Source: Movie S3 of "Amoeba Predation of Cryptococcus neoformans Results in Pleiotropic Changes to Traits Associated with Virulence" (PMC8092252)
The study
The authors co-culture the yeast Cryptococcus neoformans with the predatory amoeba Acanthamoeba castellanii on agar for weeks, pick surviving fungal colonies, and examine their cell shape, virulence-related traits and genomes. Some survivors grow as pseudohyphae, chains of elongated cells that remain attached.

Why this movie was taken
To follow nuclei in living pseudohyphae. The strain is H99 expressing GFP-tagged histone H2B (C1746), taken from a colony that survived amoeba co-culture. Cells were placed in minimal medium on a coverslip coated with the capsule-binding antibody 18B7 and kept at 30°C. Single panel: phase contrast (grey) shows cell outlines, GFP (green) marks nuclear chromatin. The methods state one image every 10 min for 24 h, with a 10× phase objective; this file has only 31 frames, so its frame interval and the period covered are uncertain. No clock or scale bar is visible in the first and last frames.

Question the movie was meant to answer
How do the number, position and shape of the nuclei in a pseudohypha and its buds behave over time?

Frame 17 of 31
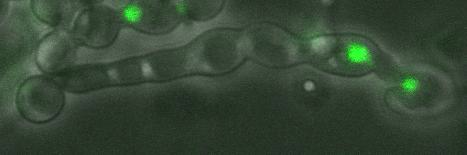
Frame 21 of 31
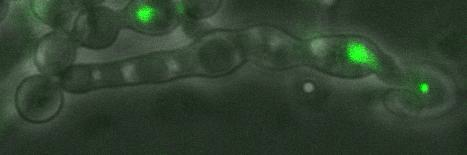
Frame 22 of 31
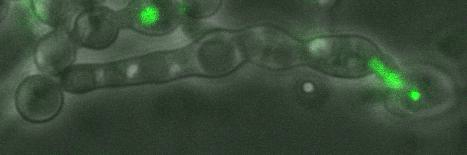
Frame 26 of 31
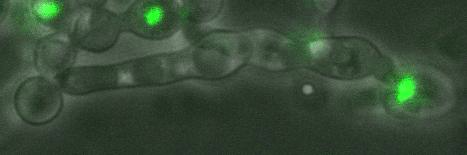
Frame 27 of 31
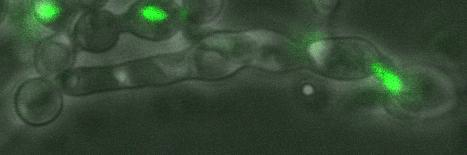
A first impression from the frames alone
One undivided nucleus shuttles repeatedly between mother and bud. After the bud-side division, the returned nucleus sits in the mother at frames 17-21, crosses to the bud by 26, is back in the mother by 28 and is in the bud again at 31. Its H2B-GFP stays one continuous mass as a teardrop, rod or sphere, so this is transit, not visible anaphase. In yeast cells, one budward migration followed by division and return is expected. Alternating microtubule and motor pulls during a delay are an inference.

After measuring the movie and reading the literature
Nucleus goes back and forth through bud neck
In one chain-forming yeast cell, after a nuclear division, the nucleus left in the mother squeezed into the bud, came all the way back, and went in again over about three hours without a division being seen.

No test here can say why this nucleus moves: the paper has no parental control movie, z-stack, or spindle or envelope marker for it. What follows is one cell.

Cryptococcus yeast normally sends its whole nucleus into the bud, divides there and returns one half to the mother. The first half of the movie fits that plan: entry at frame 8, condensation at 11, splitting at 12-13, and the larger mass stretching back through the neck at 16 and resting in the mother at 17-21.

Then, in 1 of 1 pseudohypha, the nucleus makes two full entries and one full return. It lies in the neck as a rod at 22-25, wholly in the bud at 26, wholly in the mother at 28, in the neck again at 29-30 and wholly in the bud at 31. Excursions are about 54 px against drift of at most 7 px, and frame order is sound. The mass stays compact and is never seen as condensed as at frame 11. By Figure 10's stamps this lasts about 180 min. 'Shuttles repeatedly' is true only at that count. One neighbour's nucleus stretches, retracts and stretches but never crosses.

A small second nucleus in the bud, left out by the first reader, disappears at frame 26. The authors call this fusion. From frame 21 to 28 bud label falls by 12k units and mother label rises by 20k, in the direction fusion predicts; but the mother's core was already rising before contact, the total wanders by as much, and dim label remains in the bud. Fusion is possible, not proven. A second outline beside the neck suggests a new bud, but shows no clear growth by frame 31.

My best reading, about 50%, is reversible, prolonged premitotic migration. Against it: the new cycle is not shown, the first cycle was also slow, a short mitosis could fall between frames, and the film stops before the outcome. Microtubule pulling, checkpoint delay and a role of amoeba selection are untested.

Figure 10 prints the return and second entry; its legend ends at fusion, and I found no description in the passages read. The nearest outside paper, on arrested S. cerevisiae, shows repeated neck transits of undivided chromatin. What is left as new is a single Cryptococcus example without imposed arrest, within a limited search.

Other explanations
These are not all exclusive of each other.
1) Fusion at f26, then movement of the fused nucleus (the authors' reading at 580 min), about 40%; compatible with the movement. For: the small nucleus vanishes as the large one overlaps it; bud total falls 33k to 21k and mother-plus-neck total rises 90k to 111k from f21 to f28. Against: the mother-side core was already rising, 61k to 73k, in f17-21 before contact; the gain (20k) exceeds the bud's loss (12k); the sum wanders by 20k; dim bud signal persists, so a defocused or dispersed small nucleus is possible.
2) Ordinary second division aimed at a second bud, about 30%. For: second outline from f16-17, partly overlapped by the f26 mass. Against: no clear growth of that outline; full return at f28 with no compact product left in the bud.
3) A mitosis missed between 20 min frames, its bud product defocused, about 10%. For: reported segregation is fast and dim bud signal remains. Against: the bud holds only 21k diffuse units at f28, while the mother holds 111k, and the whole mass re-enters at f31.
4) Two nuclei alternately in focus, about 8%. Against: continuous rods in the neck and near-constant core signal.
5) Drift, splice or display artefact, under 3%.

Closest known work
PMC8092252 (source, opened): same cell and frames; reports re-entry and fusion; later return and second entry are printed but not described.
PMC5365125 (nearest outside paper, opened): in Cdc20-depleted S. cerevisiae, undivided chromatin transits the neck repeatedly every several minutes; cited earlier work ties it to opposed cytoplasmic microtubule pulling. Same: undivided chromatin going back and forth. Different: ascomycete, imposed arrest, envelope known to span the neck, much faster. Left as new: full return and re-entry in an unarrested Cryptococcus pseudohypha, 1 cell.
PMC6392335 (opened): wild-type C. neoformans migration to anaphase completion averages 35 min; Bim1/dynein model; no match for shuttling terms.
PMC11142667 (opened): enters bud, divides, half returns; 6-7 min from neck to segregation; passages read show no repeated transit.
PMC12584667 (opened): T. asahii divides in the mother or near the neck.
PMC5471349 (opened): fluconazole rebudding and ploidy change; no shuttling in passages read.
PMC4767323 (opened): C. albicans hyphal nuclei, different movement.
PMC11175454 (opened): checkpoint mutants; no shuttling in passages read.

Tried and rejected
Shuffled or repeated frames: rejected. Drift: at most 7 px. Bead tracking failed by jumping between objects; body registration used instead. Alternating focus of two nuclei: disfavoured. Integrated label as a test of fusion: inconclusive in checks, and again in the regional budget of a check. My first reading of a wholly new bud glow at f28-30 is withdrawn: most of it was present at f21-27. Growth of a second bud: judged by eye only, none clear. The 1989 S. cerevisiae transit paper is not in the open collection.

